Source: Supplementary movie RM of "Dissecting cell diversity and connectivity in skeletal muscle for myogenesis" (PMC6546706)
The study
The authors isolate two cell fractions from hind-limb muscle of 6–8-week-old male C57BL/6 mice by how fast they stick to a collagen-coated dish: rapidly adhering cells (RACs) and slowly adhering myogenic progenitor cells (MPCs). They grow them in 3D Matrigel droplets as skeletal muscle organoids, alone or mixed, and ask what RACs do to MPCs.

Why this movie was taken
It is one of three matching recordings (MPCs alone, RACs alone, both together); this is the mixed one. RACs and MPCs were combined 1:1 (30,000 of each) in a 20 µl droplet of 50% Matrigel, kept 24 h in growth medium, then in low-serum differentiation medium for about 2 weeks. Single panel, live bright-field view described as ×40; no fluorescent marker or stain is described, so colours carry no label information. A yellow scale bar is at lower right, but its printed value is not clearly legible. No clock is printed and the frame interval is not stated.

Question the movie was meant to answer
Is there any movement within the co-cultured organoid at this stage, and if so, where and in what pattern?

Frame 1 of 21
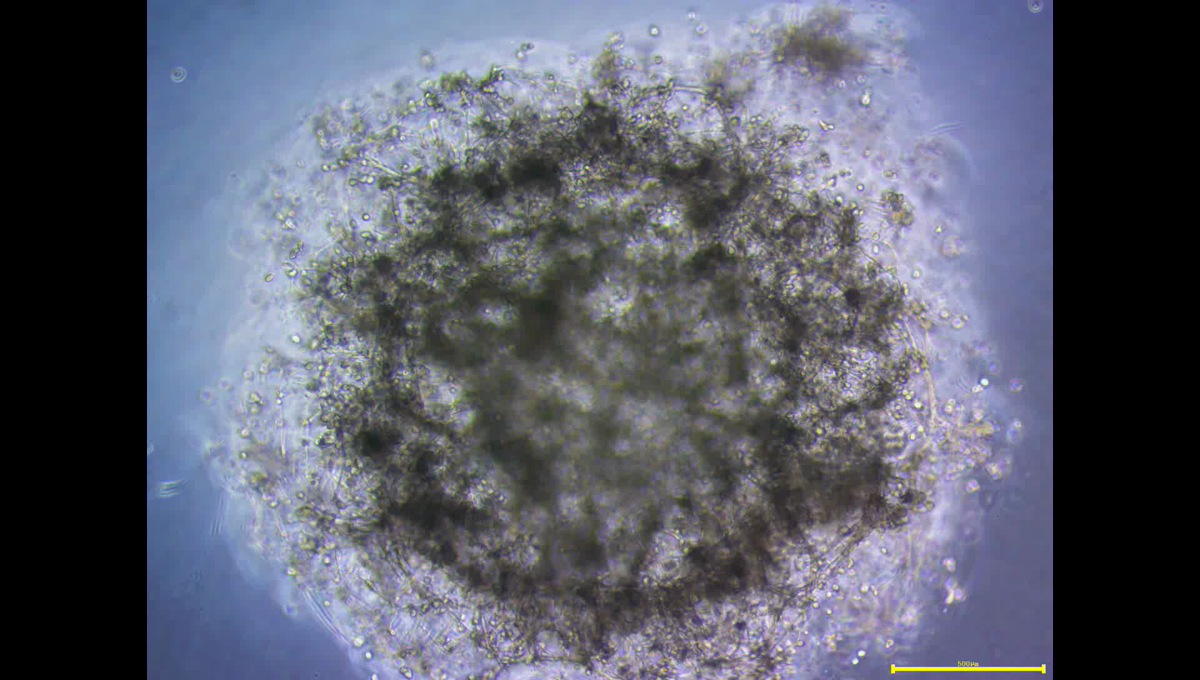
This organoid began as equal numbers of RACs and MPCs in a Matrigel droplet, and about two weeks in low-serum medium should have pushed the myogenic cells to leave the cell cycle, align and fuse into multinucleated myotubes. In other muscle cultures, RAC-type fractions are rich in fibroblast-like and other non-myogenic cells, which lay down matrix and send growth signals; here they probably give the myotubes a scaffold to pull on. Mature myotubes can twitch without a nerve: spontaneous depolarisation releases calcium from the sarcoplasmic reticulum, and actin–myosin sarcomeres shorten, dragging connected cells and gel. The movie asks whether that happens here, and whether it is local or coordinated.

At this moment the cells have built a thick, uneven tissue. Densely packed clusters in the interior block the transmitted light, while paler gaps hold fewer cells. Toward the gel rim the tissue thins into scattered round cells, some perhaps unfused or dying, and slender elongated cells; long, curved strands run along the flank of the mass and are plausible myotubes or bundles. Without a marker, shape cannot separate RACs from MPC progeny or prove sarcomeres exist. One still cannot show contraction, so this frame serves as the reference position for any movement.

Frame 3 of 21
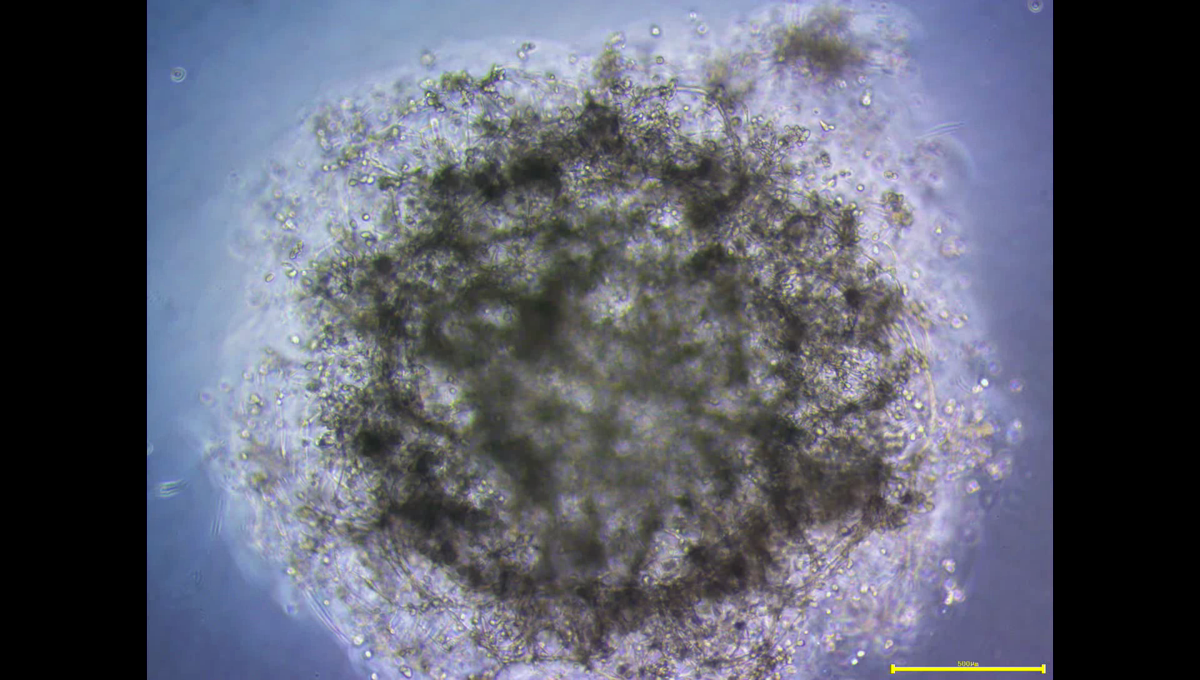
The organoid is already moving, in small patches rather than as a whole. By frame 2 the tissue along the upper rim, next to the arching strand, and the flank with the long marginal strands have each shifted by about 4–6 µm, and by frame 3 part of that shift has reversed. The arching strand, a plausible myotube or bundle, is carried sideways by about 3–4 µm at frame 3 without losing its curve or its attachments. Loose debris outside the gel stays put while this happens, so the tissue moves rather than the dish.

Shifts this small, that differ between neighbouring regions and partly undo themselves by the next frame, fit brief twitches of separate groups of myotubes better than migration or slow gel remodelling, which would accumulate in one direction. A fibre that shortens probably drags the cells and matrix bound to it, so many of the cells that move need not be contracting themselves. The central tissue moves less, either because it pulls less or because its thickness and crowding resist the pull. The sarcomeres and calcium transients behind such movement cannot be seen here.

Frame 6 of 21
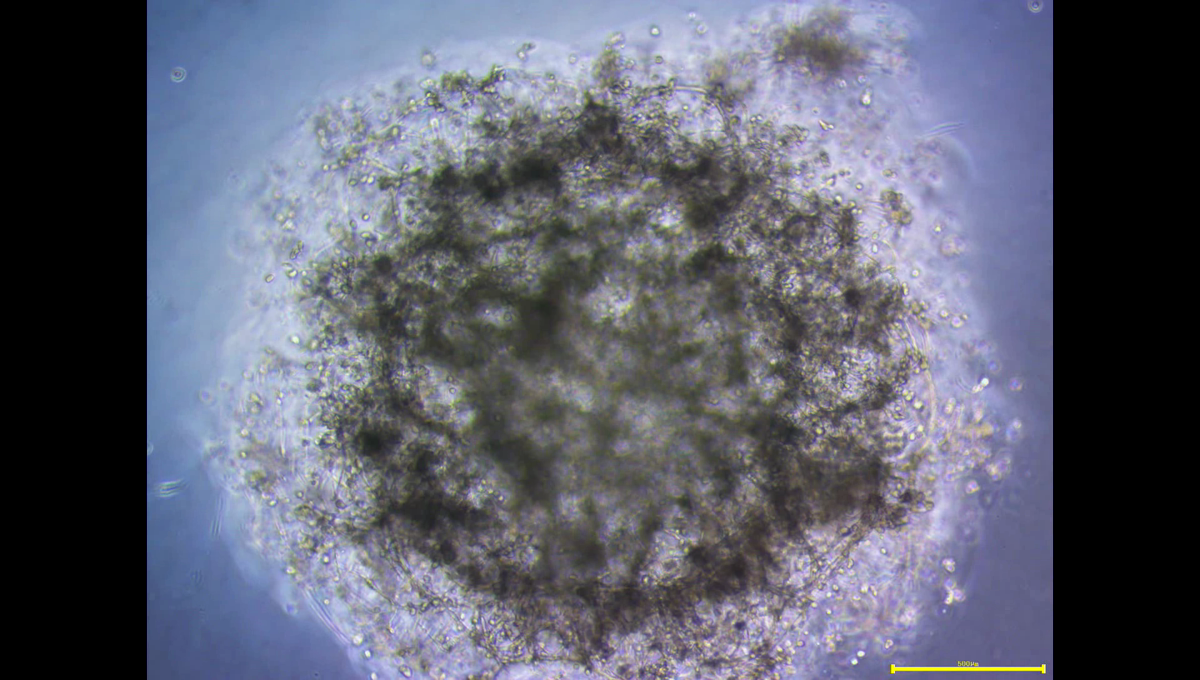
The organoid shows a pull-and-release cycle. Between frames 4 and 5 the tissue across the upper rim, including the arching strand, moves together by about 4–5 µm, with a net pull inward, toward the centre of the mass. By frame 6 it has moved back by about the same amount. The strand keeps its shape throughout, so it is carried with its surroundings rather than visibly shortening along its length. Shortening of fibres in or just beneath this rim, followed by relaxation and recoil of the stretched matrix, is the most likely cause.

As the upper rim recovers at frame 6, cells on the lower flank, opposite the marginal strands, shift by about 4–5 µm while the central tissue changes little. The two regions therefore move at different times, so this is not one contraction of the entire organoid. Their fibres are probably excited separately, and the pull seems to fade across the gel before it reaches the other side. A passive wobble of the soft droplet is a weaker alternative, because it should carry neighbouring regions together.

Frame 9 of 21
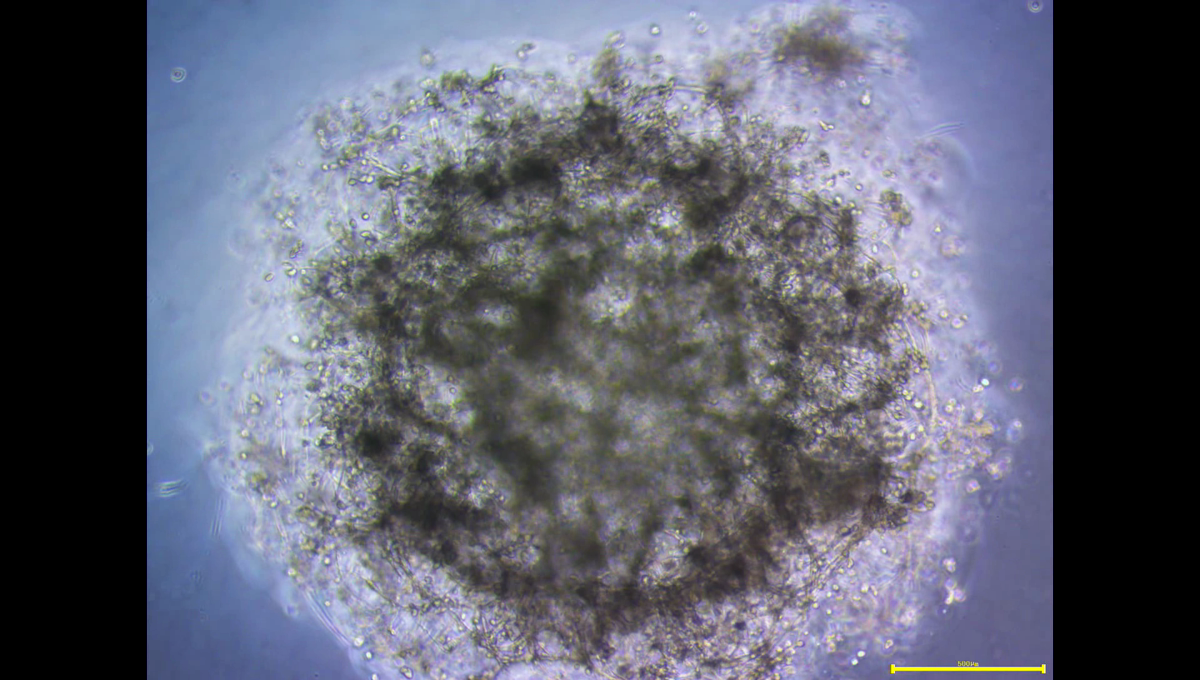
The movement passes from one part of the rim to another. By frame 7 the lower flank opposite the marginal strands springs back by about 5 µm on average, and up to 9 µm in places, completing the excursion it began at frame 6. At frame 8 the tissue beneath the arching strand shifts outward by about 4 µm, and a finger-like cluster of cells projecting into the gel nearby is displaced by 4–5 µm. At frame 9 the cells along the long marginal strands move in turn by about 4 µm. The arching strand itself stays traceable and close to its usual position at frames 8 and 9.

This succession suggests several groups of contractile fibres with their own timing, each dragging only the cells and matrix around it. The finger-like cluster is still partly displaced at frame 9, so some pulls may be held, or released slowly, for longer than one frame, whereas others are over within one. The frame interval is unknown, so neither can be turned into a duration.

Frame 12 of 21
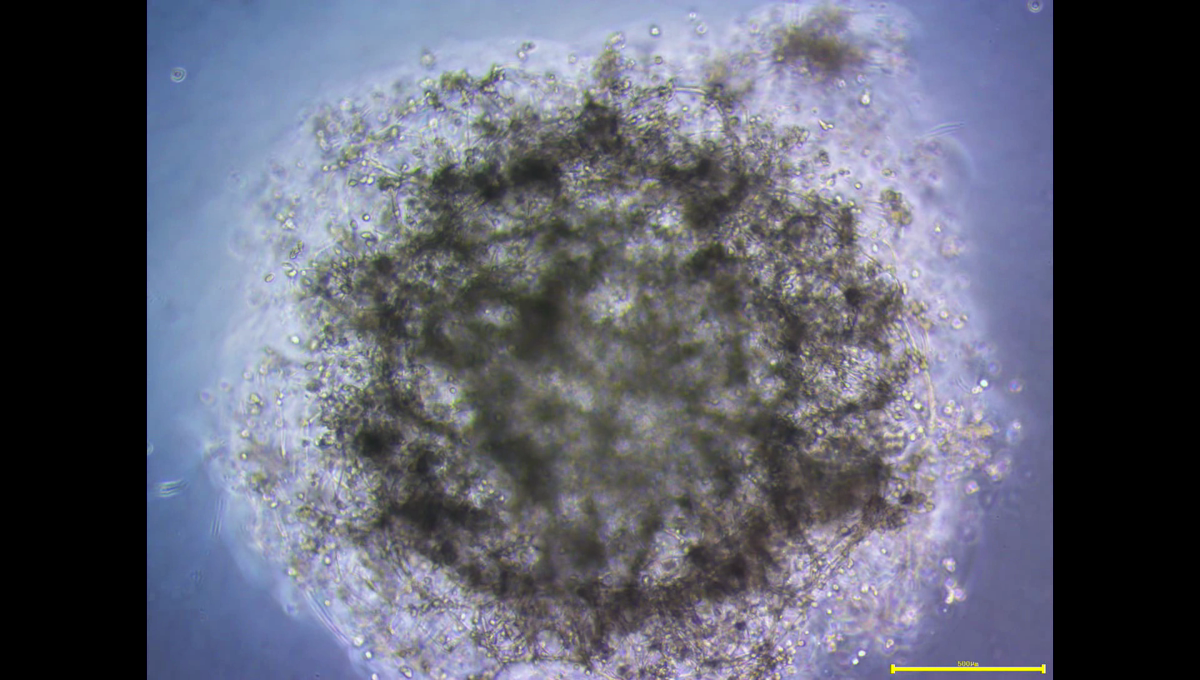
The flank bearing the long marginal strands now moves most clearly. Its cells and strands slide about 5 µm along the rim at frame 11 and the same distance back the other way at frame 12, with peaks near 7 µm, which is what a brief pull and its release would look like. If these strands are myotubes, they may be the ones shortening; otherwise they are being towed by fibres beside them. The arching strand shifts by 3–4 µm at frame 11 and then swings back at frame 12, and it remains traceable throughout.

Between these two regions, a round cell and its neighbours beside a dark knot of elongated cells jump by about 4–5 µm at frame 10 and stay mostly off their usual position through frame 12. A lasting shift beside a quickly reversing one implies that neighbouring fibre groups can be in different states, some holding tension while others relax. Calcium release and reuptake in separate myotubes would allow that, but no signal here reports calcium.

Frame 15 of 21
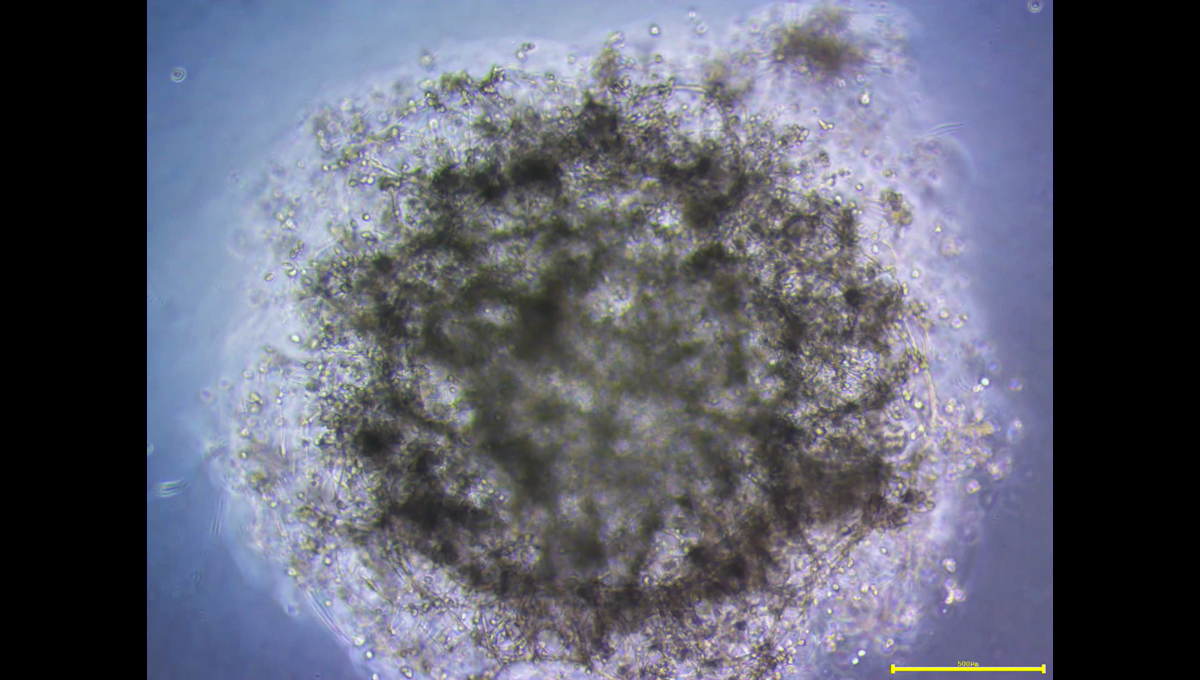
The tissue relaxes and then becomes quieter. At frame 13 the upper interior and the marginal-strand flank both shift outward by about 4 µm, and at frame 14 the outer part of the upper rim follows. The cells beside the dark knot, which had been displaced for several frames, also return toward their usual position at frame 14. Outward recovery in several places is what stretched matrix would produce once the fibres pulling on it let go, although the movie does not show where the force came from.

By frame 15 little of the organoid is moving. The main exception is a patch of the lower interior, which shifts about 4 µm toward the centre, so deeper tissue is not inert. The arching strand stays traceable, riding slightly outward of its usual position. A fall in activity like this could be a pause between spontaneous contractions, which come in bursts in other cultured myotubes (PMC5095645), but a quiet frame alone does not establish a rhythm.

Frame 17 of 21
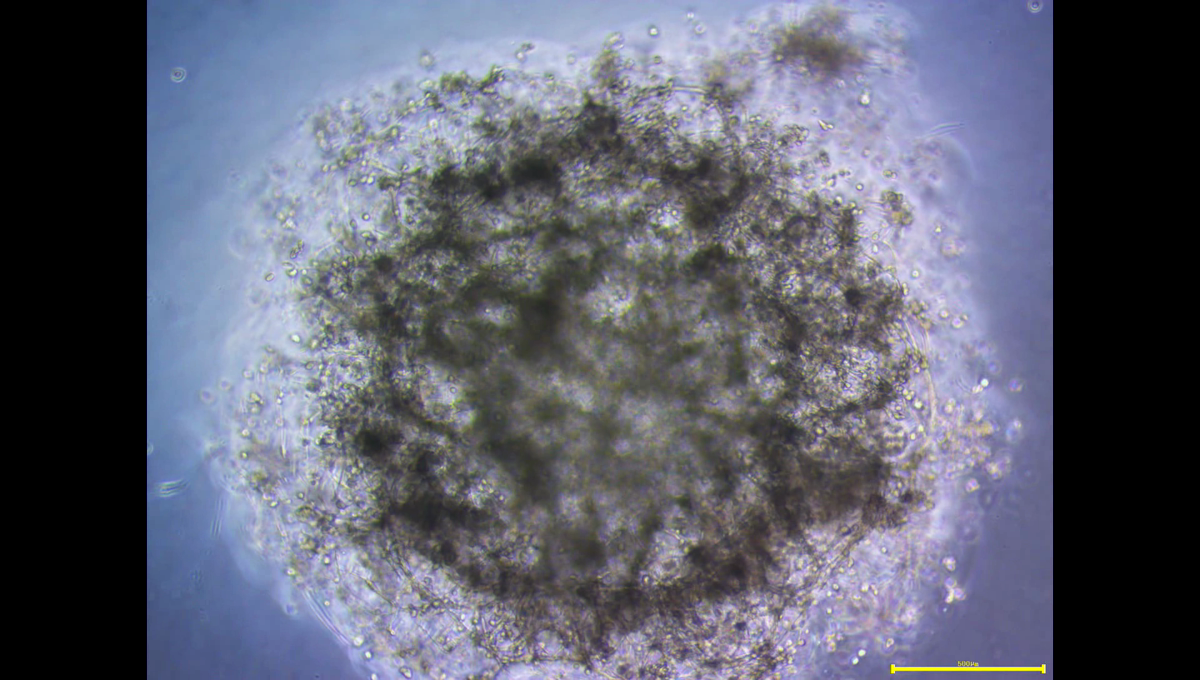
One flank appears to pull and hold while the rest of the organoid is quiet. By frame 16 the cells along the long marginal strands have been drawn about 4 µm, mostly inward toward the dense mass, and at frame 17 they are still displaced rather than springing back. Few other regions move between frames 16 and 17, which makes this one of the calmest steps of the recording so far. The arching strand lies close to its usual curve.

A held displacement differs from the quick reversals seen earlier on this same flank. Repeated firing could fuse twitches into a longer contraction, or a fibre could relax slowly against a stiff attachment; the frames cannot separate these, and two frames may span only a short time. The strands also change in clarity, but the round cells beside them change position too, so image sharpness alone does not explain the shift. The pull stays on one flank, so its fibres are not driving the whole tissue.

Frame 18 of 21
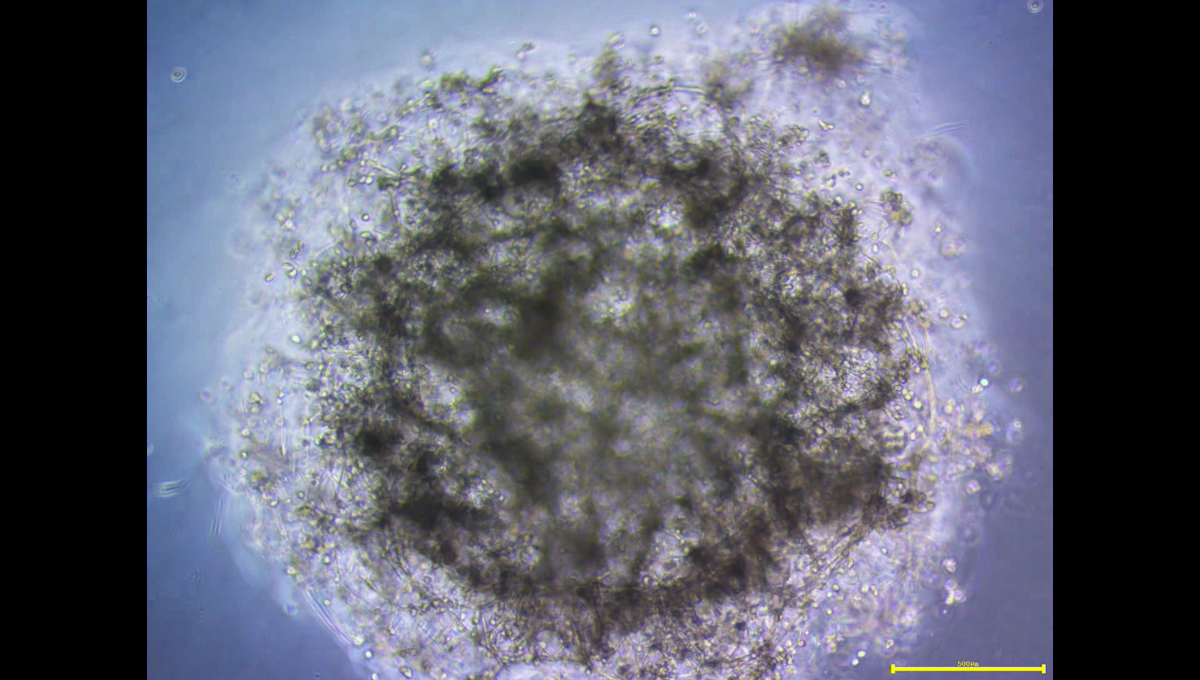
The marginal-strand flank relaxes. Its cells, which had stayed displaced for two frames, move outward by about 5 µm and come to rest near their usual position, and the tissue below them, toward the oblique bundle of elongated cells, moves with them. The return to the same place argues for elastic recoil: the fibres stop pulling, and the gel, matrix and attached cells spring back to their unloaded arrangement. Migrating cells would have no reason to reverse together.

Thin gel and scattered cells should resist a pull less than the crowded interior does, which may be why movement shows best on this flank. It may equally be that the myotubes lie mainly near the rim. The upper rim shows only small shifts here, and the arching strand stays traceable, so this release, like the pull before it, belongs to one region. Strands that move may be myotubes, or RAC-derived cells and matrix towed by them.

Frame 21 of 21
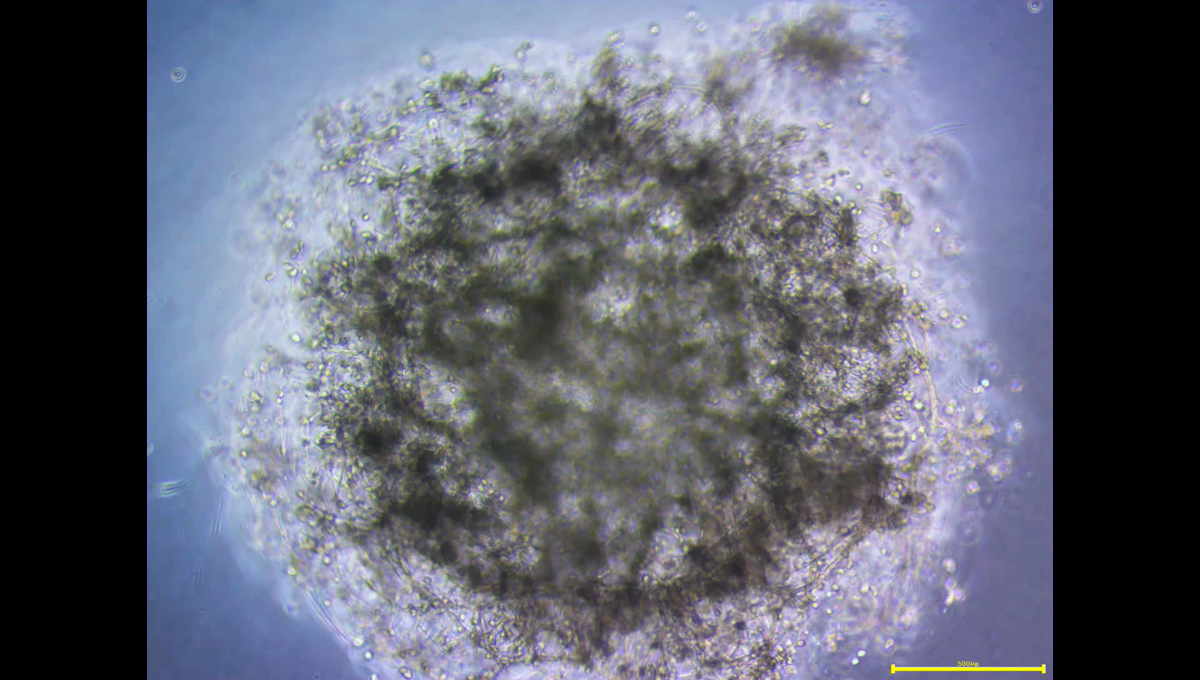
The organoid ends with its clearest twitch and then another elsewhere. At frame 20 the oblique bundle of elongated cells below the marginal strands is pulled inward by about 5 µm: its fibres bend and blur, and a bright round cell at its edge is lost from view. By frame 21 the fibres are sharp again and that cell is back in place, so the bundle has contracted, or been pulled, and recovered. The marginal-strand flank moves inward by about 4 µm at frame 20 and outward again at frame 21.

As that side recovers, the upper rim moves. The tissue under the arching strand shifts by about 4 µm and the slender cells beside it smear in one direction, while the strand becomes faint. Because fibres elsewhere are sharp in the same frame, fast movement during the exposure is the likeliest reason, although local softening could add to it. The flank opposite the marginal strands shifts by about 4 µm too. Fibre groups on different sides therefore act at different moments, which suggests weak coupling between them. The recording stops before the upper rim can relax.

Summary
This organoid is a dense, uneven tissue built from RACs and MPCs after about two weeks of differentiation. Its elongated cells and strands could include myotubes, which shorten when the sarcoplasmic reticulum releases calcium onto actin–myosin sarcomeres and recover as calcium is pumped back and the stretched matrix recoils. RAC-derived cells probably supply some of that matrix, but without markers neither lineage nor sarcomeres can be identified.

The movie has no clock, so I give times as frame numbers. The tissue moves in local patches throughout, by about 3–7 µm against a scale bar that reads 500 µm. The upper rim pulls inward at frame 5 and returns at frame 6, when the lower flank opposite the marginal strands shifts; that flank springs back at frame 7. The marginal-strand flank moves at frame 11 and reverses at frame 12, is held inward at frames 16–17 and relaxes at frame 18. Frames 15 and 17 are the calmest. At frame 20 the oblique bundle is pulled in and recovers by frame 21, as the upper rim smears. Twitching of separate fibre groups is the likeliest cause.

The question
Yes, there is movement within the organoid. It is small, strongest in the outer tissue and weak in the centre. It is patchy rather than organoid-wide: neighbouring tissue moves together over a few hundred micrometres, but regions about a millimetre apart show almost no correlation. Most shifts reverse by the next frame and a few last two or three, so activity is intermittent; no rhythm is resolved. Debris outside the gel stays still, which excludes stage drift. In the matching MPC-only and RAC-only recordings, no patch moves more than about 3 µm between frames. That fits a need for both fractions, but it rests on one organoid each, with unknown frame intervals.

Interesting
1. Different rim regions move at different times, as if several spontaneously active fibre groups were only weakly coupled (moderate confidence; a passive wobble of the soft gel could add to it). Calcium imaging with fast recording, before and after blocking myosin with blebbistatin, would test whether each patch has its own source.

2. Long strands run along the margin, roughly parallel to the gel edge, and this flank moves repeatedly. Cell-generated tension at the boundary may have aligned them, and they may be the pulling fibres or be towed by them. The arrangement and the movement are clear, but the cause and the strands' identity are guesses. Myosin heavy chain and collagen staining, and droplets of different shape or stiffness, would help.

3. Opaque clusters surround a paler, blurred interior that moves less than the rim, with many round cells in the rim gel. Uneven growth or poor nutrient supply could leave fewer working myotubes inside, and the round cells may be unfused or dying. Confidence is low, because thickness and focal plane affect opacity and hide motion. Sections stained for Pax7, myosin heavy chain, cleaved caspase-3 and a hypoxia marker, with lineage-labelled RACs, would separate these.

